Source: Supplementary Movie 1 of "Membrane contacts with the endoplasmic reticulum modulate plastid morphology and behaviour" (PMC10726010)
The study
The authors use time-lapse confocal imaging of stable transgenic Arabidopsis thaliana (Columbia) seedlings carrying fluorescent markers to study how plastids move and change shape, and how this relates to the endoplasmic reticulum.

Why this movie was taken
It is part of the basic description of the BnCLIP1-eGFP line, before other markers are added. BnCLIP1 is a putative chloroplast lipase from Brassica napus, previously studied only by transient expression in tobacco leaves. Green is BnCLIP1-eGFP; blue is chlorophyll autofluorescence (false colour), marking the plastid bodies; the grey background appears to be transmitted light. The ER is not labelled, nor is the plastid stroma. The linked figure shows hypocotyl cells, with epidermal chloroplasts and larger ones in the layers beneath; the movie itself does not label cell types. Single panel, 90 frames over 180 s (about 2 s apart), played at 5 frames per second. Scale bar 10 µm.

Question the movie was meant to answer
Where is the green signal relative to the blue plastid bodies, and how does each behave over time?

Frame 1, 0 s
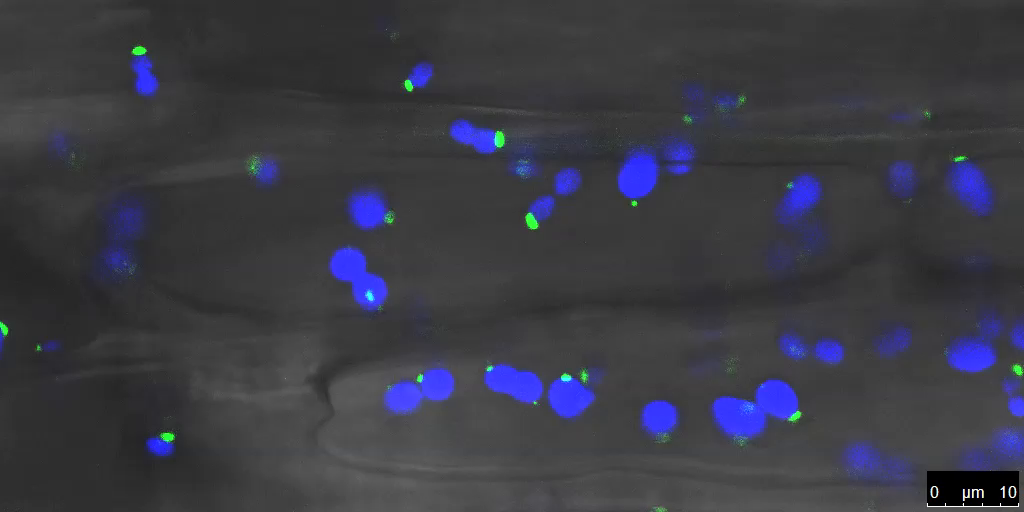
The cells here are elongated and most likely belong to the hypocotyl. In such cells a large vacuole presses the cytoplasm into a thin layer and strands, where actin and myosin move organelles and plastids lie close to the ER. Chloroplasts make fatty acids and exchange lipids with the ER; a lipase like BnCLIP1 could release fatty acids from plastid membrane lipids, though this movie reports the fusion protein's position, not its activity.

At the start, BnCLIP1-eGFP is concentrated in discrete patches at plastid edges rather than spread around the envelope or through the body. Many plastids carry one patch, often at a pole; some show two or none in this optical plane. Where a patch overlaps chlorophyll, it may simply sit on the face above or below the body. Smaller plastids, about 3 µm long, tend to bear the broad caps, while many larger chloroplasts, near 5 µm, have only specks, perhaps reflecting different cell layers. Several plastids are paired or constricted, which could mean division or mere contact.

One speck lies just off a large chloroplast, either free or joined to it by unlabelled stroma or envelope. The test is whether patches stay with their plastids, slide over them, or leave as the plastids move and change shape.

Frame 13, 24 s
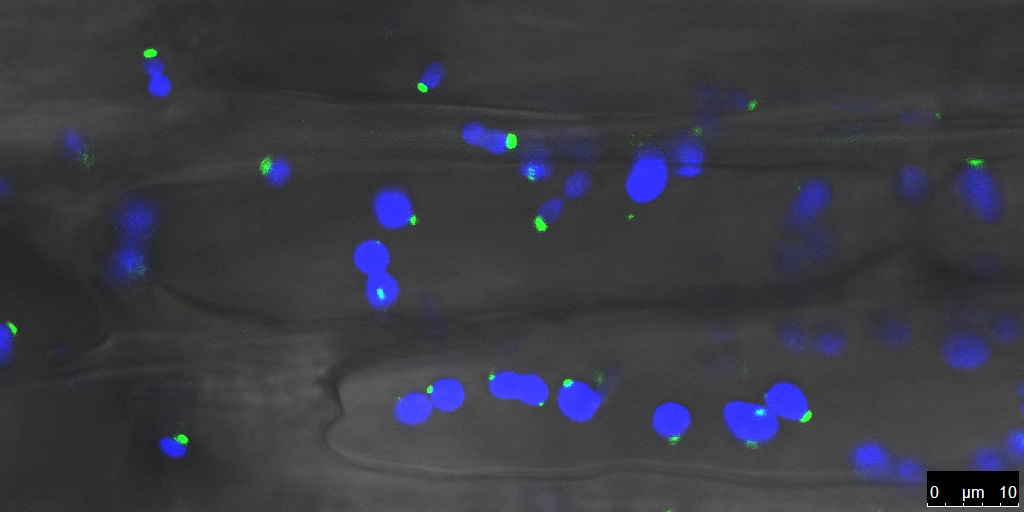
BnCLIP1-eGFP patches mostly travel with their plastids, which suggests they are held at particular sites on or in the plastid rather than drifting freely in the cytosol. All the cells shift together by about 1.1 µm, so only motion beyond that counts. In the central cell, a large chloroplast advances about 1.6 µm further with its edge patch still in place. The joined pair below it swings more upright, its upper body moving nearly 2 µm, while the lower keeps its place and its patch; the two stay joined, whether by an isthmus or by adhesion. Actomyosin or streaming could drive this. The small plastids keep their polar caps.

The detached speck behaves differently: it moves about 3 µm by 16 s, ending about 2.5 µm farther from its chloroplast, then comes about 1 µm back while the body stays almost still. That favours a tip on a stromule, a thin stroma-filled extension, lengthening and retracting, but without a stromal marker a free particle remains possible. Some patches brighten or fade along with changing focus, so this need not mean gain or loss of protein.

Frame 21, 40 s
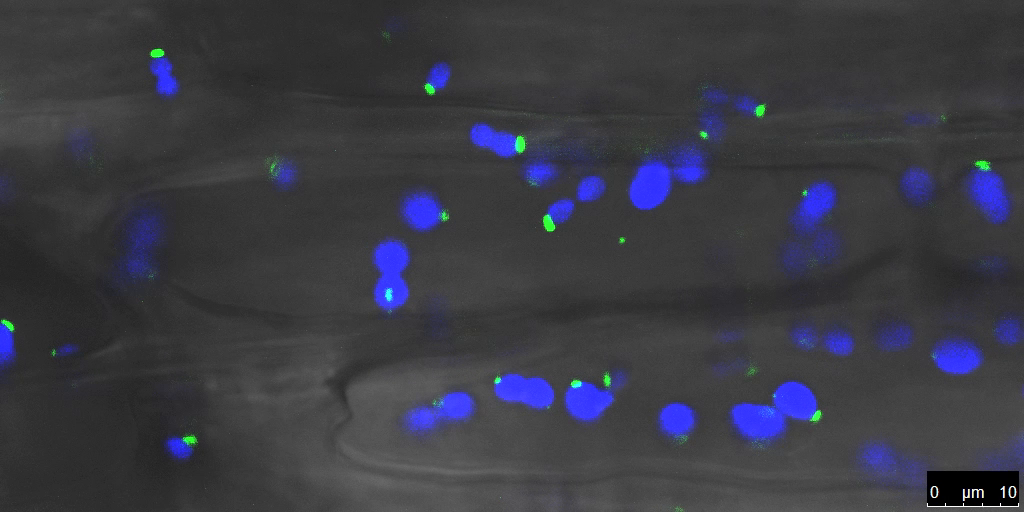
BnCLIP1-eGFP remains anchored while plastids move at different rates, so the patches behave as part of the plastid. Beyond the roughly 1 µm shift shared by the field, the large chloroplast in the central cell travels about 2.5 µm, fastest before 30 s. Its edge patch goes with it and swings slightly around, probably because the body is rotating. The joined pair rotates to upright with the lower patch in place, while small plastids beside it barely move, so the force seems to act locally.

The detached speck moves out again, about 2.7 µm farther from its chloroplast by 32 s, fading midway, then keeps its distance to 40 s. Moving out, partly back, out again and pausing fits a stromule tip, but a particle carried along actin could do the same.

Patches now appear on some larger chloroplasts as their bodies sharpen and others blur, probably through focal drift, so counts from one plane, including my size comparison, are unreliable.

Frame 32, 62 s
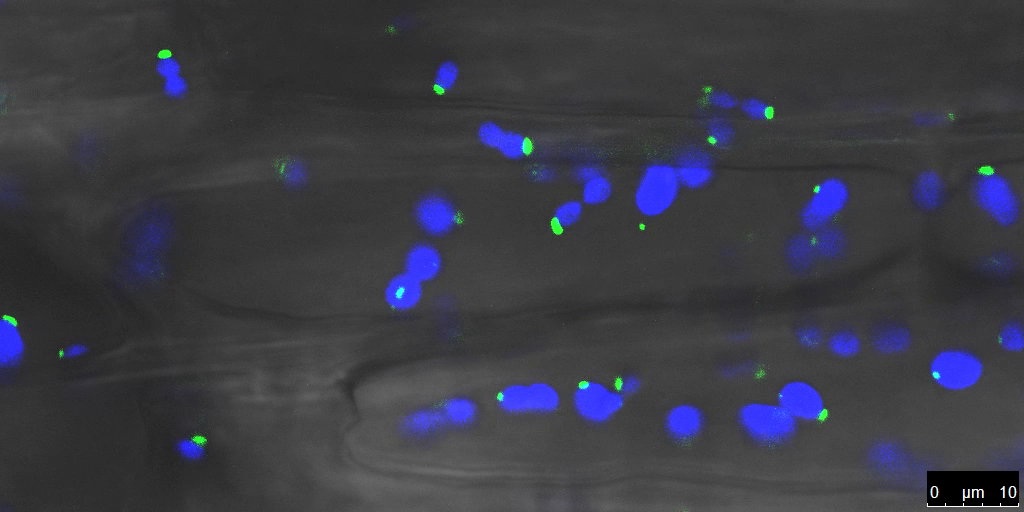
BnCLIP1-eGFP keeps its place on plastids even as their bodies turn. In the lower cell, the double-lobed chloroplast swings toward the cell's long axis with its patch still at the same end. Farther along that cell, a large chloroplast moves about 1.5 µm beyond the field and its edge patch swings with it, while brightening, which may be focus. Sites fixed to the plastid explain this better than patches sliding freely over the envelope.

In the central cell, the joined pair tips past upright, mainly from 44 to 54 s: its upper body moves about 2.5 µm beyond the field's roughly 1 µm shift, its lower body much less. Their spacing hardly changes, so the connection acts like a hinge under local force, without visible separation.

Over nearly the same seconds, the detached speck moves back about 2 µm toward its almost stationary chloroplast, then slows while still farther out than at the start. A second, partial return strengthens the case for a retracting stromule, though an actin-borne particle could still reverse; the overlap in timing perhaps reflects shared cytoplasmic motion.

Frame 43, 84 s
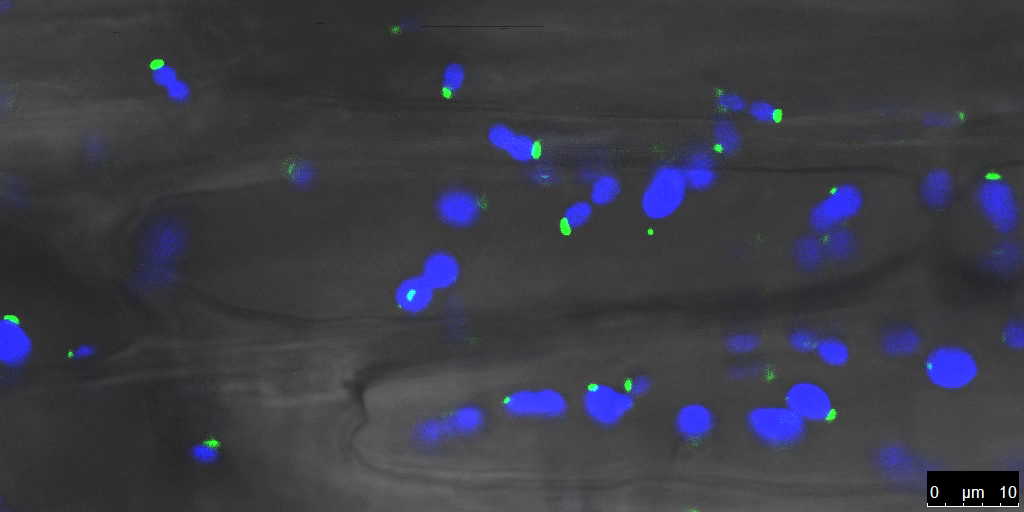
Individual plastids are turned and pulled separately, with BnCLIP1-eGFP sites turning with them. In the cell above, a small constricted plastid barely moves until 76 s, then tips by 80 s. Its capped pole swings nearly 2 µm beyond the field's roughly 1 µm shift while the far end moves little. Such an abrupt pivot suggests a local pull, probably by myosin on actin, though the movie shows neither.

In the lower cell, a large chloroplast tilts one way until about 70 s, then reverses by 76 s. Its edge patch follows the rocking, as expected of a site fixed to the body. Two smaller chloroplasts nearby move about 2 µm beyond the field, while a third only follows it.

In the central cell, the joined pair tips further at unchanged spacing, but the detached speck holds its distance from its chloroplast. That independence weakens my suggestion that shared cytoplasmic motion moved them together earlier; a paused stromule tip or particle remains possible.

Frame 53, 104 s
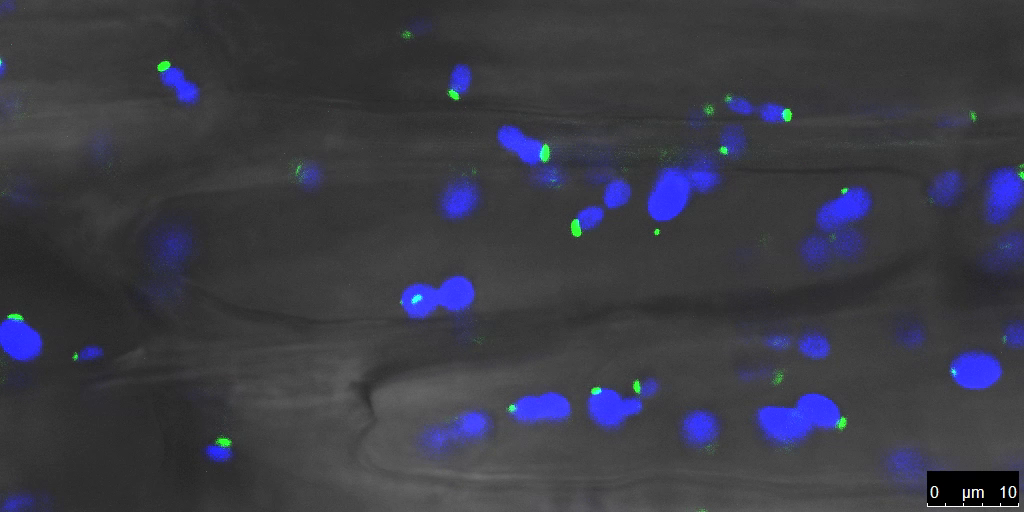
Plastids keep being pushed and turned one by one, and each BnCLIP1-eGFP site goes with its own body. Past the central cell's end wall, a chloroplast tilts, fastest until about 94 s, and its polar patch swings over 2 µm beyond the field's roughly 1 µm shift.

In the lower cell, a large chloroplast slips back about 1 µm relative to the field until 94 s, then reverses and moves nearly 3 µm forward by 104 s. Its edge patch stays at the same end, now trailing. Local actomyosin forces or streaming could reverse it; the movie cannot tell which.

The joined pair swings almost parallel to the cell axis, mostly before 94 s, then slows. Its spacing hardly changes, and a narrow waist is clearer. A persistent isthmus seems more likely than chance contact, but chlorophyll alone cannot prove continuity.

The detached speck still keeps its distance, so this pause cannot distinguish a resting stromule tip from a stalled particle.

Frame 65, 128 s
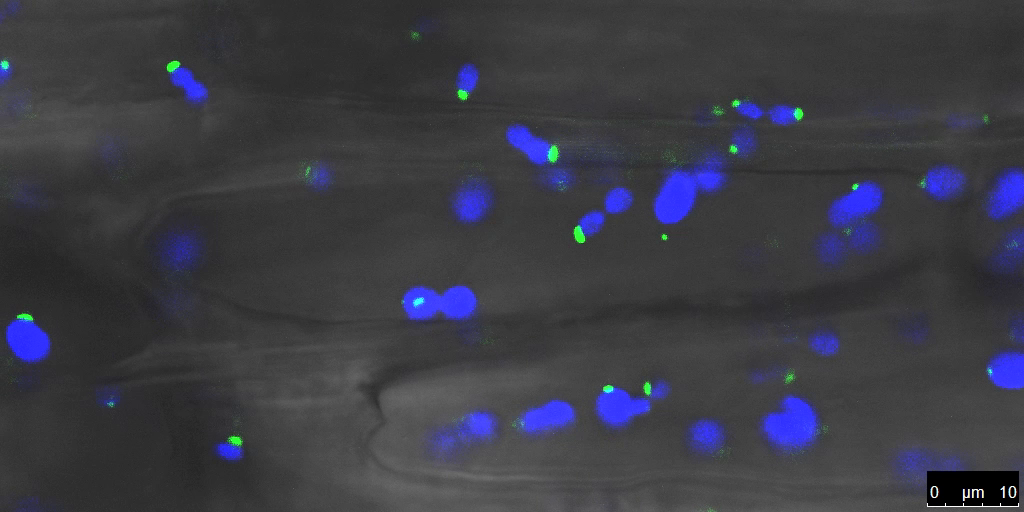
Two chloroplasts in the lower cell slide over each other, and BnCLIP1-eGFP follows the one that moves. They start as touching ovals spanning about 9 µm together and change little until about 112 s. The patch-bearing one then moves across its neighbour, carrying its patch about 3 µm inward relative to the field, and the joint outline shortens to about 6 µm with a notch where the two bodies overlap. The visible chlorophyll area falls by about a quarter and the patch fades after 120 s, so the moving plastid is probably also sinking out of the focal plane. Folding of one lobed plastid is less likely, because the two outlines were distinct beforehand.

Farther along the cell, the chloroplast that reversed keeps advancing, about 3 µm beyond the field's 1 µm shift, fastest before 112 s, with its patch still trailing. Sustained travel suits directed transport or streaming.

The joined pair finishes aligning with the cell axis at unchanged spacing, and the detached speck still keeps its distance. At the central cell's end, a chloroplast sharpens as a patch appears at its edge, supporting focus rather than new recruitment.

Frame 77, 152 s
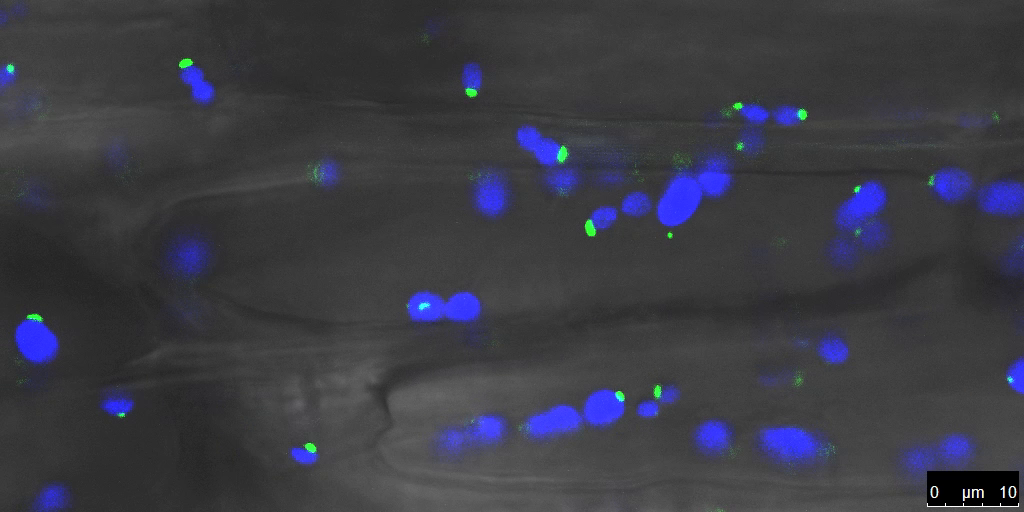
A small plastid beyond the lower cell's end suddenly accelerates, and BnCLIP1-eGFP stays on its pole. It barely outpaces the field until 144 s, then runs about 5 µm in the last 4 s. A speed above 1 µm/s is in the range reported for several myosin-dependent organelles in tobacco-family leaves [PMC4591342], so actomyosin transport or streaming is likely, and the patch survives it.

In the lower cell, a large chloroplast that has so far kept its place, with a small lobe at its side, backs off about 2 µm, mostly from 142 to 150 s. The lobe keeps to the field and comes apart as a separate small body by 146 s. It has only about a fifth of the larger body's area, so parting contact seems more likely than completed division, though an unlabelled stromal bridge could persist. The patch barely moves relative to the cell as the body slips past, and ends on the side facing the small body. The body may have rolled, or the patch may be held from outside, which tempers my view that sites are fixed to the body.

The two overlapping chloroplasts show only one oval by 132 s, with a faint patch at its edge, as expected if the other has gone deeper. The joined pair's lower sides now end along a straight line at the cell's side wall, probably hidden by the wall rather than flattened. The detached speck still keeps its distance.

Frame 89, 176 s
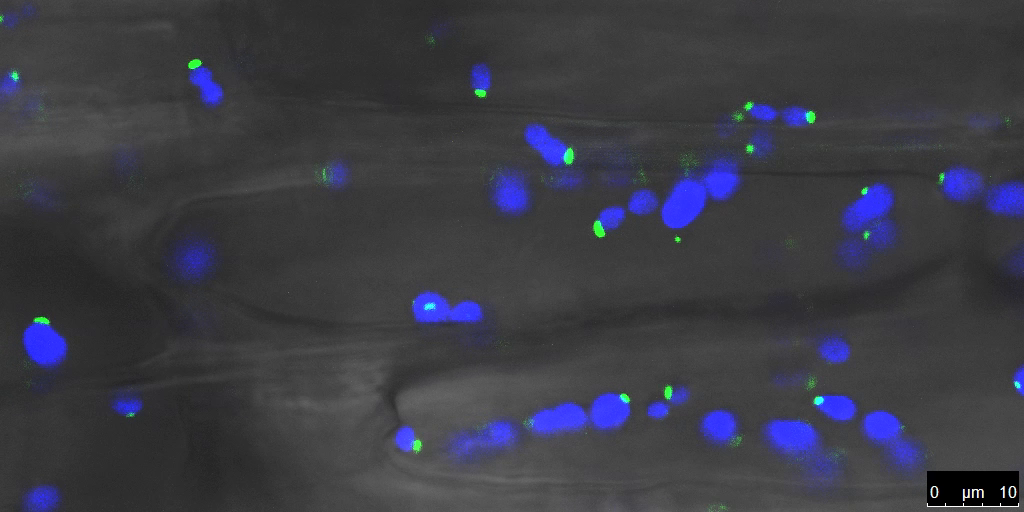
Fast transport now carries plastids in two places while most others stay put, and BnCLIP1-eGFP keeps its polar position on those that show it. The small plastid that had accelerated travels another 10 µm or so beyond the field's 1 µm shift. It slows, almost stopping by 172 s, then moves about 2.5 µm in 4 s, its patch leading as the body swings round. It ends just inside the lower cell's outline; since a plastid cannot cross a wall, my cell assignment was unsafe, and overlapping cells or a slanted wall are likely.

In the lower cell, a large chloroplast runs about 10 µm against the field's shift, fastest from 160 to 168 s, then stops. At 170 s a tapered plastid with a bright tip patch emerges from its outline, and from 172 s it moves on alone, tip first. It may have overtaken or risen into focus; separation from the chloroplast is unproven. Such stop-and-go travel suits actomyosin.

Between 160 and 164 s the second body of the joined pair dips toward the cell's side wall, its visible height falling by more than a third, and then partly returns. Its top sinks about 1 µm while the first body stays in place, so the pair seems to tip slightly past parallel, with part of the second body hidden at the wall rather than shrunken. The joint still acts as a hinge. The detached speck keeps its distance, leaving isthmus and stromule unresolved.

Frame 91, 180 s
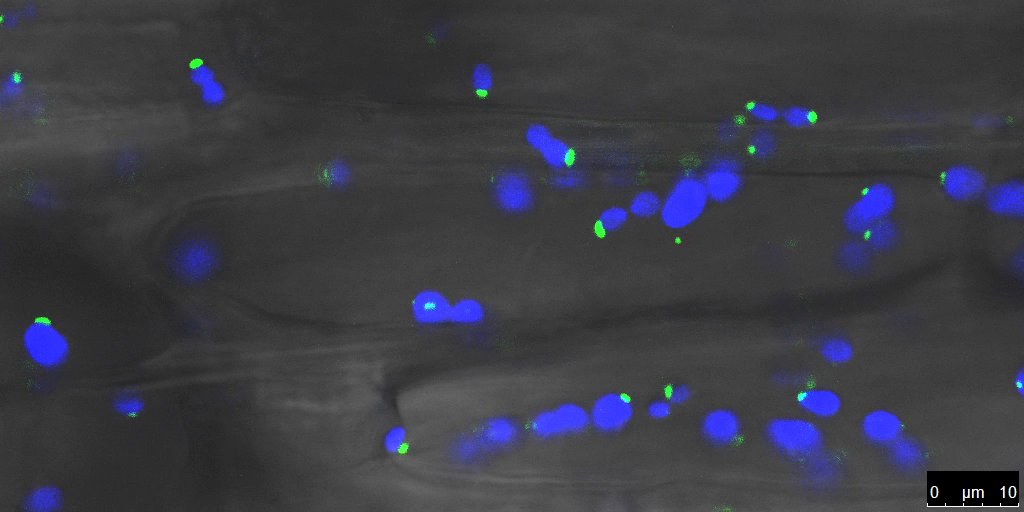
Most plastids now rest while two still move, each keeping its BnCLIP1-eGFP patch at the same pole. The tapered plastid in the lower cell travels another 2 µm or so, faster in the last 2 s, with its patch leading. By contrast, the small plastid at that cell's end first pivots, swinging its patch, then backs about 1 µm toward the wall. The patch that led its earlier run now trails, so polarity of the patch does not dictate travel direction. Local actomyosin pulling or streaming remains the probable driver.

The joined pair and detached speck hold their spacing, so isthmus and stromule are still unproven.

Across three minutes, BnCLIP1-eGFP marks discrete sites at plastid edges, often poles, and these mostly move and turn with the chlorophyll bodies. That favours anchoring to the plastid, perhaps in the envelope or a stromal protrusion; contact with the ER would be plausible, but this movie cannot show it, nor lipase activity.

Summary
In these elongated, probably hypocotyl cells, plastids lie in thin cytoplasm and are moved individually, probably by actomyosin or streaming, neither of which is labelled. BnCLIP1-eGFP marks small sites at plastid edges, often a pole, and most sites travel and turn with their chlorophyll bodies. All cells also shift together by roughly 7 µm, which is not plastid motility.

In the central cell, a joined pair of chloroplasts swings through upright at 40 s to nearly parallel with the cell axis by 104 s, at almost constant spacing; from 160 s one body dips toward the side wall and is partly hidden there. A detached speck moves away from its chloroplast, partly returns, moves out again by 32 s, partly returns by 62 s and then holds its distance.

In the lower cell, one large chloroplast slips back, then advances from 94 to about 120 s; two others slide over each other from 112 s; and a fourth backs away from a small body at its side at about 146 s. From 148 s a small plastid runs more than 10 µm with its patch attached, and from 152 s a large chloroplast runs about 10 µm. Most other plastids barely move, so force acts locally. Apparent shape changes are mostly rotation, overlap, focus or hiding at a wall.

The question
The movie answers clearly for position and motion, but only partly for compartment. BnCLIP1-eGFP lies mainly in discrete patches at or just beyond the chlorophyll edge, with no continuous ring around the body; overlap, as in the joined pair, may be a patch above or below it. The bodies shift, pivot, stop and run, and patches usually follow, leading or trailing (0, 40, 104 and 180 s). Two cases differ: the detached speck changes its distance (0, 40 and 104 s), and one patch changes sides on its chloroplast (140 and 152 s). Without envelope, stroma or ER markers, the patch could be in the envelope, in a stromal protrusion or at an ER contact. In tobacco leaves, GFP-tagged BnCLIP1 was placed at contacts between ER and chloroplasts [PMC3202582], which these edge patches fit but do not prove.

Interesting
In the lower cell, a patch keeps pace with the cell while its chloroplast slips about 2 µm past, moving from one shoulder to the other mostly between 142 and 150 s. It may be held from outside, perhaps by the ER, although rolling of the body could look the same. My confidence is low to moderate. Fast z-stacks with an ER marker would separate these.

The detached speck makes two excursions but stays near one nearly stationary chloroplast. A stromule tip extending and retracting is likely, with moderate confidence: in the paper's movie with a stromal marker, BnCLIP1-eGFP patches sit at the ends of thin stromules well away from chlorophyll. A free particle on actin remains possible here. A stromal fluorescent protein would show any connection, and actin or myosin inhibition would test the driver.

The joined pair turns by roughly 130° by 128 s without changing spacing, as if hinged by an isthmus. This could be stalled division or firm adhesion. I am fairly sure of a mechanical link, but not of continuity. Photobleaching a stromal marker in one body and watching for exchange would test it, as would FtsZ labelling.

